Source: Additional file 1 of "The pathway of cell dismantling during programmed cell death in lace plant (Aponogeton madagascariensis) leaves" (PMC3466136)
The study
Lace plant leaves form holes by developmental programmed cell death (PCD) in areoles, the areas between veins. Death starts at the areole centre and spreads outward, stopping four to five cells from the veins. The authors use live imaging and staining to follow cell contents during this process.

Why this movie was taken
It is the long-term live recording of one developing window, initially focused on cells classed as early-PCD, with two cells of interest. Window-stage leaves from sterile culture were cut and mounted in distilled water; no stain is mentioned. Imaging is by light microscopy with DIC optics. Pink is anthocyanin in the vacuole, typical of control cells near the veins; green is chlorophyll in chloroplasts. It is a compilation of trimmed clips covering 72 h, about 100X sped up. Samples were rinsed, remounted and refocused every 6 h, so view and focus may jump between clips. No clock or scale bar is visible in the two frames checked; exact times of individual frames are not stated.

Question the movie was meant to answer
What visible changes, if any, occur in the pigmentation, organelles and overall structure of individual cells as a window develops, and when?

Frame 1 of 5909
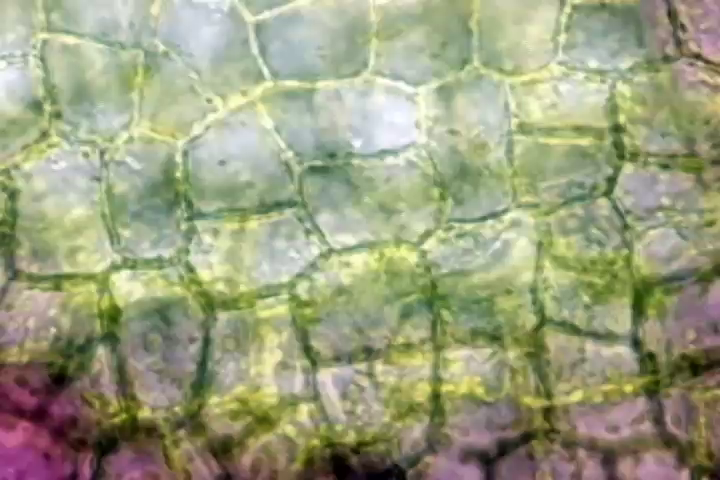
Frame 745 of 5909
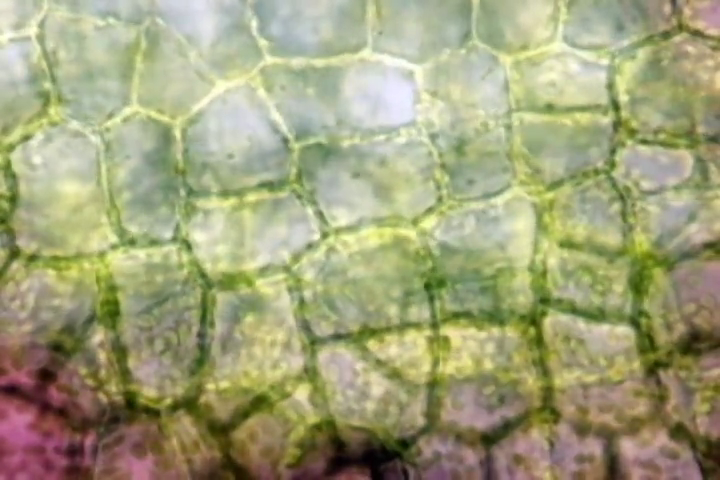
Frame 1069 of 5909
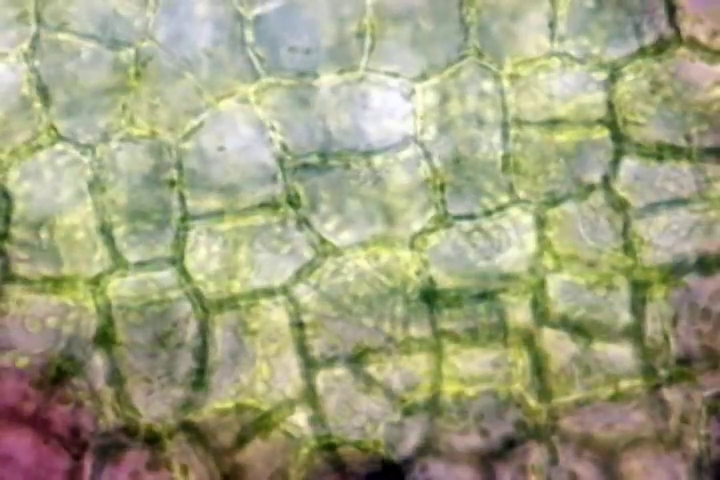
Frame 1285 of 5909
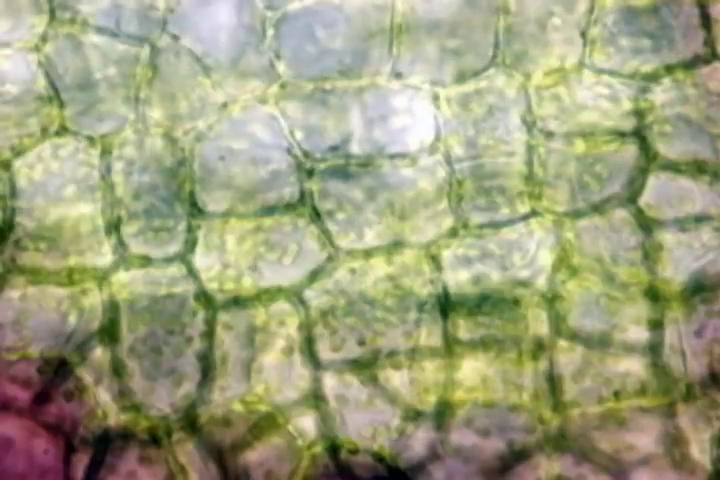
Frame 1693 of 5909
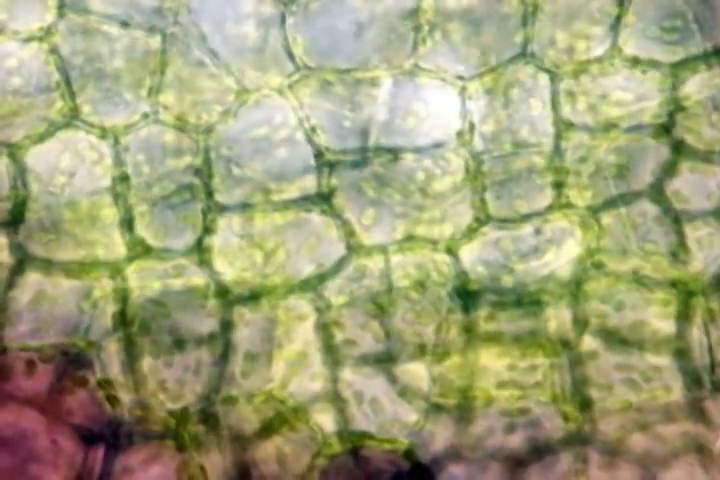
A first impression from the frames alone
Early-PCD cells seem to widen strongly along one axis while they are being dismantled. Seen (rough reading of the contact sheets): the aggregate cell becomes roughly one and a half times wider while its height hardly changes. Its lateral neighbour and the polygonal cell behave similarly, and a cell near the margin widens less. Much of the change lies around clip breaks and little follows after about frame 3400. A pure zoom would enlarge both axes equally. Known: turgid young leaf cells can expand. Inference: early-PCD cells may keep enough turgor and wall extensibility to grow, and a growth difference between interior and margin could load the tissue before a hole opens. Chloroplasts also look larger later, so a magnification change, tilt after remounting or another focal depth could contribute. None of the notes considered this.

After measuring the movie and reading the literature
Doomed lace-plant cells lengthen between filmed clips
In one three-day recording of a lace-plant leaf making a hole, three of three measured doomed cells became 1.4 to 1.5 times longer in one direction before death and tissue nearer the margin lengthened almost as much, but nearly all of the change falls in gaps between clips, so growth is likely yet was not itself seen.

Three of three measured cells in this dying areole become longer along one axis while their contents are dismantled. Their widths rise 1.42-1.50 times between the first and last frames, while heights rise 1.04-1.17 times (hand-read). Registration agrees: 1.38 across and 1.20 vertically for the field, and 1.35-1.48 across in four of four strips. The observation holds for this one leaf, with the correction that height rises somewhat.

The test that would show growth directly cannot be run: no continuous clip spans a size step. About 30 of 32 log-percent fall at cuts, some 25 of them at six of 58 cuts, the largest with a change in colour balance. Within 14 early clips strain was 1.05 log-percent across and 1.74 vertically, so visible footage shows no directional growth. Steady growth would predict only about 1.5% there, so this does not refute growth either. The method recovered a synthetic stretch exactly. The leaf was rinsed and remounted every six hours and clips were trimmed. S2, with early-PCD cells of another recording, showed 0.1% in one session.

Optical causes fit poorly. A zoom would enlarge both axes equally; rescaling would strain every strip alike, but strips differ at one cut; tilt would need nearly 40 degrees. Figure 1D and F, drawn to one scale with stated constant settings, show cells 1.24-1.46 times longer along the same axis and 1.04-1.15 across. Magnification was not checked with an internal ruler, and Figure 1G's bar conflicts with its caption. Swelling in distilled water or flattening at remounting remains a serious rival.

The interpretation is partly supported. Size change is seen; growth is inferred; turgor, wall extensibility and mechanical loading are untested. The change is not special to early-PCD cells: the strip next to the pigmented margin also lengthens by a third, though it mixes cells whose fate was not established. The gradient is small. Enlargement nearly ends by about frame 3471, when upper cells are browning, but a detached leaf may simply have stopped growing.

The text never mentions enlargement, although Figure 1 contains it. Figures 2-8 were read only as captions. The nearest paper opened, PMC8361799, reports expansins and aquaporins in window leaves and proposes cell expansion in doomed and surviving cells. What is left as new is an amount and an axis from one leaf. The plain reading is ordinary directional leaf growth continuing into early cell death.

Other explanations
1. Passive swelling in distilled water, or flattening at remounting (about 17%): steps coincide with apparent remounts and clips show no directional strain, which fits. Against: steps continue over several breaks, and the strain has a consistent axis. No control separates it from growth.
2. Zoom or video rescaling as main cause (about 5%): a zoom enlarges both axes equally, and rescaling gives one strain everywhere, but axes differ and strips differ at one cut (about 10.3, 9.8, 8.0, 7.4% at 2381). A small isotropic zoom within the total is not excluded. Fig. 1G's 40 um bar is as long as the 30 um bars despite 'constant' settings.
3. Tilt (<3%): a residual anisotropy of about 1.25 needs about 37 degrees, over 130 um of depth across a field of about 225 um (estimated from the Fig. 1 bar), which would not stay in focus.
4. Different cell layers compared (about 5%): focus changes and a second wall network appears after 2391; the polygon junctions are nevertheless traceable on both sides.
5. Expansion specific to early-PCD cells, as an addition to whichever main cause holds (about 8%): the strip gradient is only 1.48 to 1.35 and the lowest strip also lengthens by a third.

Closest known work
PMC8361799 (passages opened) is nearest: pre-perforation and window leaves upregulate expansins, wall-loosening enzymes and aquaporins; the authors say cell expansion matters for growing leaves and for PCD cells and propose vacuole-driven expansion in NPCD and PCD cells. Same: window leaves grow and doomed cells are expected to expand. Different: transcripts only. What is left as new: a number and an axis for the enlargement in living cells, from one leaf.
PMC5486552 (passages opened): perforation expansion means the hole enlarges; no cell strain in the passages found.
PMC7417610 (not opened; search entry only): anisotropic cell expansion in the maize leaf; no cell death.
PMC3466136 (source, opened): shows but does not describe it. Two searches on expansion before death found nothing closer.

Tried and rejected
Local junction tracking (60 px windows) drifted by about 20 px by frame 3471 and lost points leaving the frame; its distances were not used. A first slow registration chain was stopped after 154 frame pairs. The top strip's vertical strain at 1871 (-20 to -30%, cc 0.46) is a failed fit and makes that strip's vertical total (0.87) unusable. The whole-field fit at 1871 gave 4.2% along x where strips gave 11-13%, so the chained total is uncertain by several percent. A chloroplast ruler was not measured. Fig. 1G was not used for strain because of its scale bar.

